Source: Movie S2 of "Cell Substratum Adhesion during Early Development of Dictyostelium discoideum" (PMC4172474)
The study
The authors measure how strongly Dictyostelium amoebae stick to glass, in wild-type and mutant cells and at different times of development, with a microfluidic shear-flow device and with single-cell force spectroscopy on an atomic force microscope (AFM).

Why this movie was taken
It illustrates the AFM assay. A cell is glued to a tipless cantilever with Cell-Tak, pressed on a glass surface (standard settings: 500 pN for 30 s), then pulled off at 2.5 µm/s; the cycle is repeated. Movies S1–S3 share one caption (top-view bright field, epifluorescence, side-view bright field); from the file order and the dark, fluorescent frames this is taken to be the epifluorescence view. Single grey-scale panel, no labels. The fluorescent marker, strain, developmental time, frame interval and scale are not stated for this movie. The paper mentions a nuclear RFP for the flow assay, but whether it is used here is not stated. Which part of the cycle is shown is also unsure.

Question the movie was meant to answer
What do the cell's outline and fluorescence look like during the AFM approach and retraction, and do they change?

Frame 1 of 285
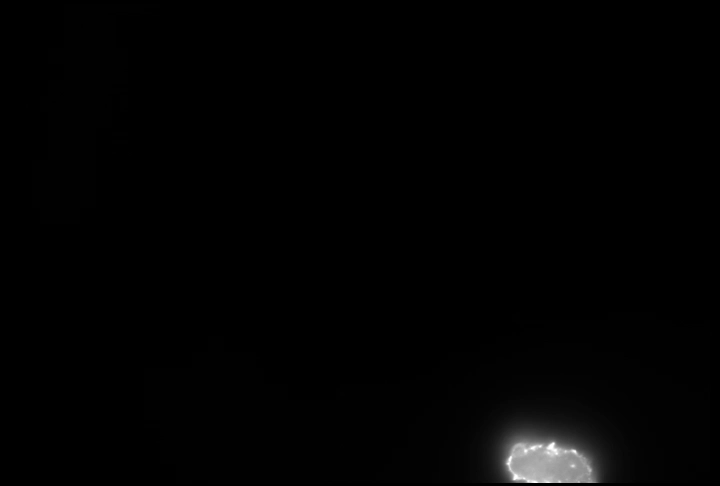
The subject is a Dictyostelium amoeba, whose shape is set by a plasma membrane over a thin actin-myosin cortex. From other work, these cells lack integrins of the animal type and grip surfaces partly through SibA, which talin couples to cortical actin, with SadA needed in part to keep SibA levels up [PMC12686525], along with less specific attraction to glass. In this assay, a cell is glued to a cantilever, pressed on glass and pulled away. The force needed to detach it reflects both how many bonds formed and how the membrane and cortex yield under load.

The bright amoeba seen at the start is probably a bystander resting on the glass: in the companion top-view bright-field movie of the same field, the cantilever lies clear of it and is still out of focus. The view is face-on to the glass, so the cell's edges are its sides, and its far side is cut off by the image border. Its cortex is active and uneven: the reporter is concentrated in a thin, patchy rim, with a diffuse cytoplasmic pool and a bright spot inside. A purely nuclear marker would not give this pattern; an F-actin reporter probably would, though a membrane or other cortical label remains possible. The cell carries a short, bright spike, probably a small actin-rich protrusion, and at one end a rounded bulge with a fainter rim, which may be a bleb or a macropinocytic cup.

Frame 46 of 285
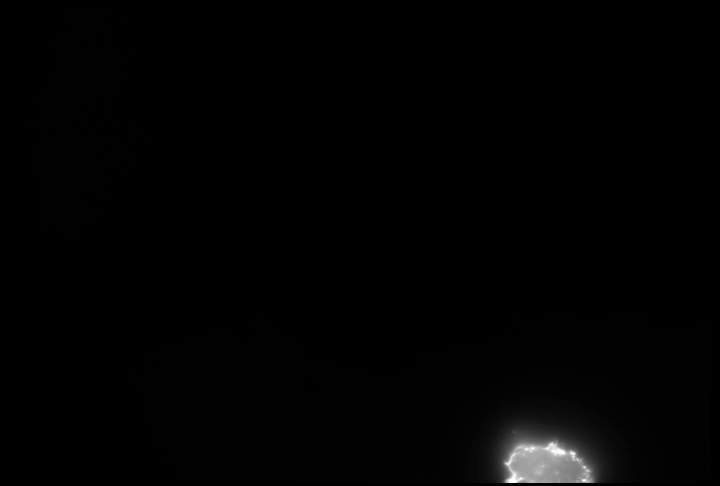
The cell is rebuilding its cortex while staying in place, so this interval shows its own activity, not a pull from the assay. In the plane of focus the rounded bulge flattens into the cell outline, and its faint edge becomes a brighter rim by frame 31. That would fit a bleb acquiring a new actin cortex or a collapsing macropinocytic cup. The companion bright-field movie still shows a blunt projection at this shoulder, however, so the bulge has probably not been fully absorbed; part of it may stand above the focal plane. A small isolated spot of reporter appears near that projection's tip by frame 46.

The short spike broadens at its base into a thick cortical patch, from which a hair-thin process projects by frame 31. This is probably local actin assembly feeding a filopodium-like protrusion. The flank beside the bulge draws out into a small point, the adjoining corner brightens and spreads outward, and the opposite rim breaks into more separate puncta. Such turnover favours an F-actin reporter over a plain membrane label but doesn't prove it. The corner's spreading could be a growing foothold or a ruffle; fluorescence seen face-on doesn't separate attached from unattached edges.

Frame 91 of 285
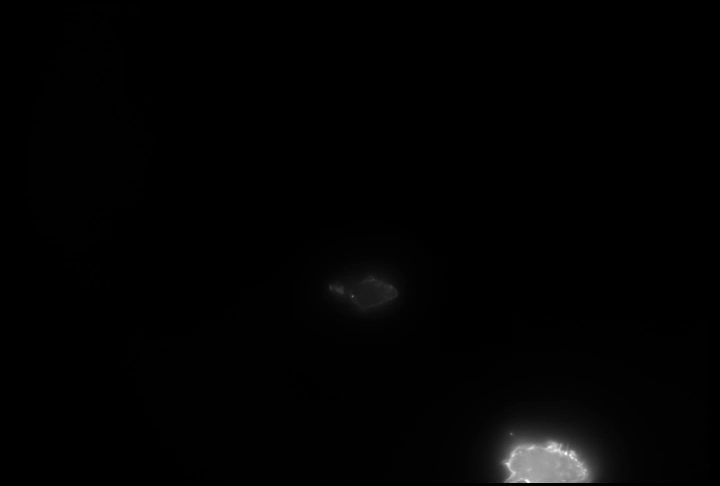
The cantilever-held amoeba is being lowered toward the glass. A faint, broad haze at frame 61 strengthens by 76 and condenses into a sharp cell outline at 91, with no sideways movement, as expected for a cell descending into focus. In the companion top-view bright-field movie of the same field, a cell at this very place sits on the cantilever near its tip. The bright cell is therefore a neighbour on the glass that the cantilever does not touch.

The held cell has a similar thin rim and darker interior but is much dimmer. Its sharp rim argues against poor focus as the main reason, so lower reporter expression or a thinner cell is more likely. A faint granular patch separated from its outline could be part of the cell or material stuck to the cantilever. Arrival in the neighbour's focal plane puts it close to the glass, but contact itself cannot be seen in this view.

The bright cell stays in place while its cortex keeps remodelling: its thick patch splits into several short spikes, and fine projections rise from the punctate flank, probably filopodia-like actin bundles. Its corner spreads furthest around frame 61 and then thins, favouring a transient ruffle over a growing foothold.

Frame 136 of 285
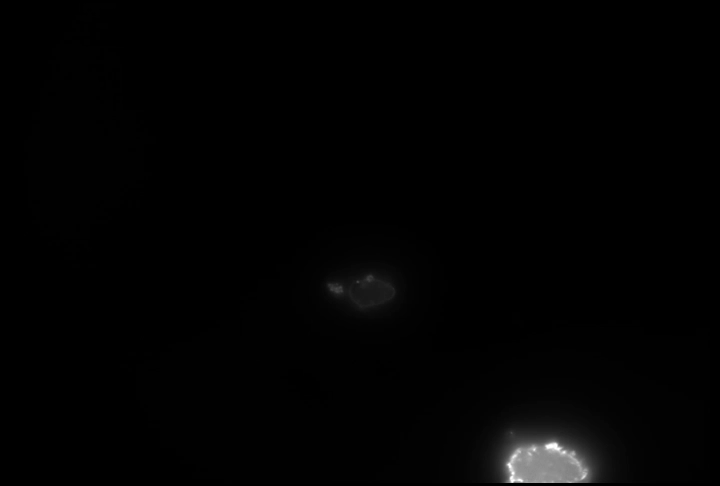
The held amoeba is probably being pressed on the glass through this interval: it stays in focus and in place, and the companion bright-field movie shows the cantilever holding still in focus for about as many images. Its response is modest. The outline rounds slightly, with its length-to-width ratio falling from about 1.56 to 1.45 at nearly constant area, so it does not clearly spread. A small knob grows on its edge, and the separate granular patch becomes brighter and more compact while the cell's interior does not brighten. Its cortex is therefore probably active, although contact and force are not recorded here.

The bright amoeba is withdrawing its thin projections and concentrating its cortex into fewer, denser sites. By frame 106 the spike and pointed corner have pulled in, and the splayed upper spikes give way to a compact patch that is brighter by frame 121 and still there at 136. The fine projections fade as the rim becomes beaded. With an F-actin reporter, this would fit filopodia-like bundles disassembling while a local ruffle or cup builds. The isolated spot near the tip of its blunt projection dims by 136, perhaps because that projection is shrinking.

Each image is held for 15 frames, so changes arrive as single steps and their true speed is not known.

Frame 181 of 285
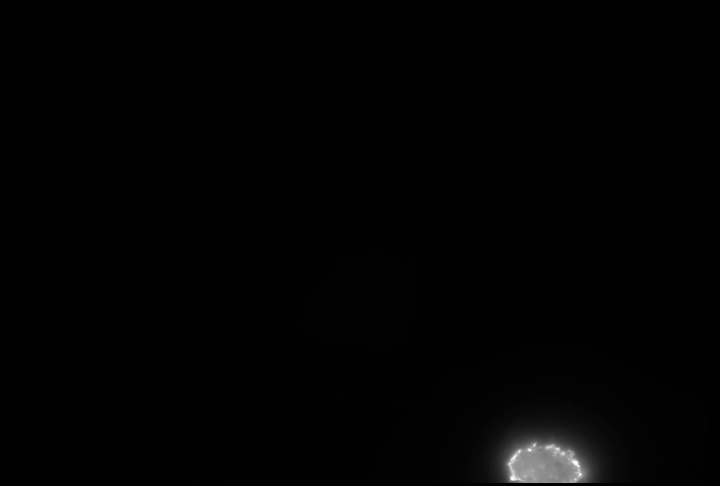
The held amoeba is being lifted off the glass by the cantilever. It is still sharp at frame 151, blurs to a haze by 166 and is nearly gone by 181, when only a very faint, broad haze remains, without sideways movement, while its bright neighbour stays in focus. A general focus shift would have blurred both. The companion bright-field movie of the same field likewise shows the cantilever and its cell going out of focus together after the hold.

Just before lifting, its rim gains several puncta on the side away from the granular patch. These could be small actin foci near the contact, or a slightly different plane. The patch blurs and leaves with the cell, so it is carried by the cell or cantilever. No fluorescent residue or tether is visible, but a thin, dim one could be missed.

The bright cell keeps remodelling: its dense patch breaks into puncta, a thin spike rises by 166 then shortens, and the flank far from the blunt projection draws inward. The isolated spot at that projection's tip is gone by 166. None of this needs the cantilever, which does not touch this cell.

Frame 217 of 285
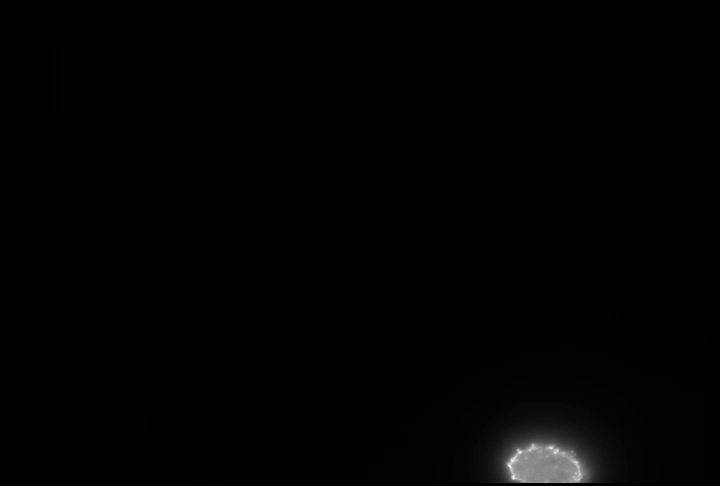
The held amoeba stays out of view, as expected for a test cell raised above the glass; its last trace of haze fades by frame 196, and the companion bright-field movie shows the cantilever out of focus after retraction. No fluorescent residue is visible where it was, so any membrane or cortical material left on the glass is below detection.

The bright neighbour keeps redistributing its cortex without shifting its position. The dense patch on the flank away from the spike thins by frame 199 and is a fainter, beaded rim by 211, while the frilled projection beside it also fades. On the opposite shoulder, a new short spike forms by 211, and the existing spike becomes broader-based and more upright. The cytoplasm dims by only about 3%, so bleaching alone is unlikely to explain the patch's loss. With an F-actin reporter, this would fit one actin assembly site being dismantled as small protrusions grow elsewhere, probably through routine turnover. Because this happens while the test cell is out of view, it needs no cantilever contact.

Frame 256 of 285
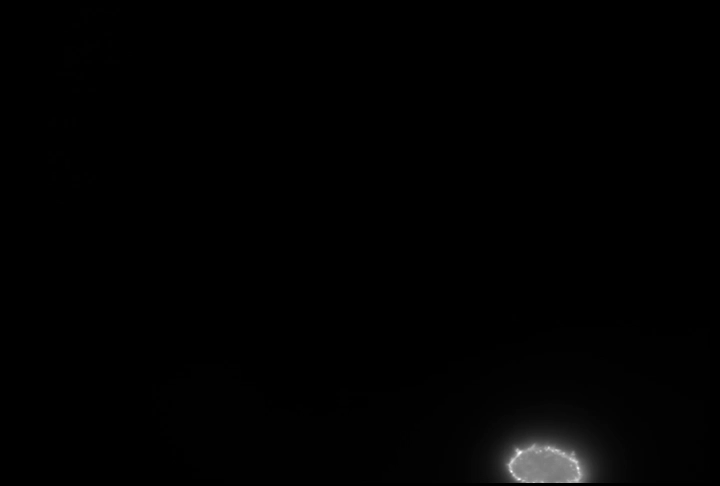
The bright amoeba keeps assembling and dismantling small cortical structures without moving, and the dim, held amoeba remains out of view, so no second press on the glass is seen.

The spike lengthens by frame 230, then leans over and fades by 256. With an F-actin reporter, this would fit a short-lived filopodium-like bundle growing and then disassembling, although tilting out of focus could also dim it. The spike on the neighbouring shoulder thickens over a brighter base, and the frilled projection on the opposite flank condenses into a small knob. The cell's angular corner smooths into a rounded, beaded flank by 243, perhaps as a local protrusion or attachment is lost.

A bright spot just inside the rim appears by 230 and is joined by another by 256. These are probably small actin foci, perhaps at endocytic sites or on the cell's upper or lower surface.

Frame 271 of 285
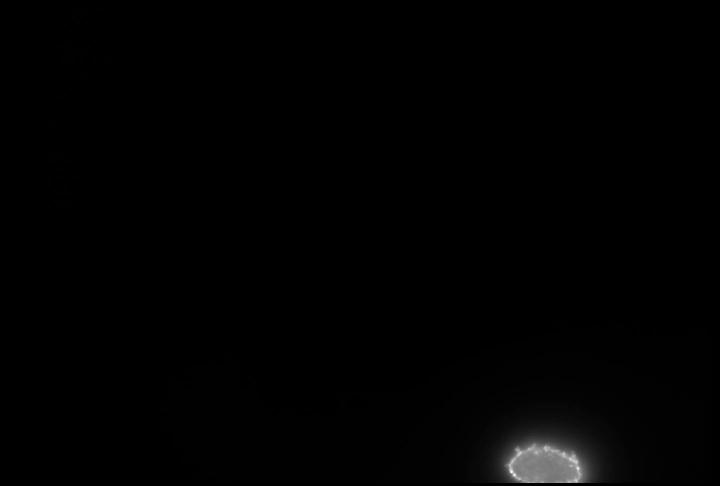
The bright amoeba continues its small-scale cortical turnover, and the dim amoeba stays out of view, so there is still no second press. Frames 256 and 266 are practically identical, probably one held image, so the changes appear as a single step by frame 271.

The shoulder spike loses much of its bright base but keeps a compact, knobbed tip. With an F-actin reporter, this would fit actin being dismantled at the root before the protrusion itself is withdrawn. On the opposite flank, the small knob broadens and merges more closely with the rim, probably as it is drawn back into the cortex. The foci just inside the rim rearrange: those below the leaning spike blur into one patch, while one near the far flank looks brighter and longer.

The cell body keeps its outline throughout, so these local changes do not add up to spreading or crawling.

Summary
A *Dictyostelium* amoeba grips glass partly through membrane proteins that talin couples to a thin actin cortex, according to other work [PMC12686525]. Pulling it off therefore tests both its bonds and its cortex. Two cells appear here, seen face-on to the glass; times are frame numbers because the interval is unstated, and each image is held for 15 frames. A bright amoeba stays in focus throughout. Its reporter marks a patchy rim and a cytoplasmic pool, most like an F-actin probe. Its rounded bulge gains a brighter rim in the focal plane by frame 31, thin spikes project by 91, and a dense cortical patch forms by 121, then breaks up by 181. Spikes keep forming and fading afterward, while one flank draws inward between 91 and 181. A dim amoeba grows from a haze (61–90) into a sharp outline at 91, stays sharp through the image shown at 151, blurs by 166, is nearly gone by 181 and leaves no haze by 196. In the companion top-view bright-field movie of the same field, a cell at this place sits on the cantilever, so the dim cell is the held one, lowered to the glass and lifted away, and the bright cell is an untouched neighbour. No second approach is seen.

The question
Yes, in outline, for one cycle. Approach turns a haze into a thin fluorescent rim around a darker interior (61–91). While in focus, probably pressed on the glass, the held cell rounds slightly (length-to-width ratio about 1.56 to 1.44), grows a knob and gains rim puncta by 151, but its total signal changes by less than 3%. On retraction it blurs and disappears without visible stretching, tether or fluorescent residue (166–196). So outline and cortex change modestly, and the large brightness changes report height; the puncta could reflect a slightly different plane. Contact and force are not recorded. The bright cell remodels without being touched, and even with the held cell absent (196–271), so cortical change alone isn't evidence of a response to loading.

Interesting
First, the held cell's rim gains puncta shortly before it lifts. They could be actin foci assembled at the contact, strengthening adhesion. Confidence is low, since a focus shift could reveal them. TIRF imaging synchronized with force, at several contact times and with latrunculin, would test this.

Second, a separate granular patch beside the held cell brightens by about a third while the cell's interior does not, and leaves with it. It could be a protrusion joined out of plane, or membrane stuck to the Cell-Tak-coated cantilever; textured material lies there in bright field. I am fairly sure it travels with the cell or cantilever, but unsure what it is. A membrane dye and z-stacks would show any connection.

Third, the bright cell ends with about 16% less visible area, a smoother corner and about 24% dimmer cytoplasm than at frame 1, both changing gradually. It may be losing attachment or rounding under illumination, or shifting partly past the image border; bleaching could explain the dimming. The shape change is clear, its cause is not. Interference reflection microscopy at different light doses, with the whole cell in view, would separate these.

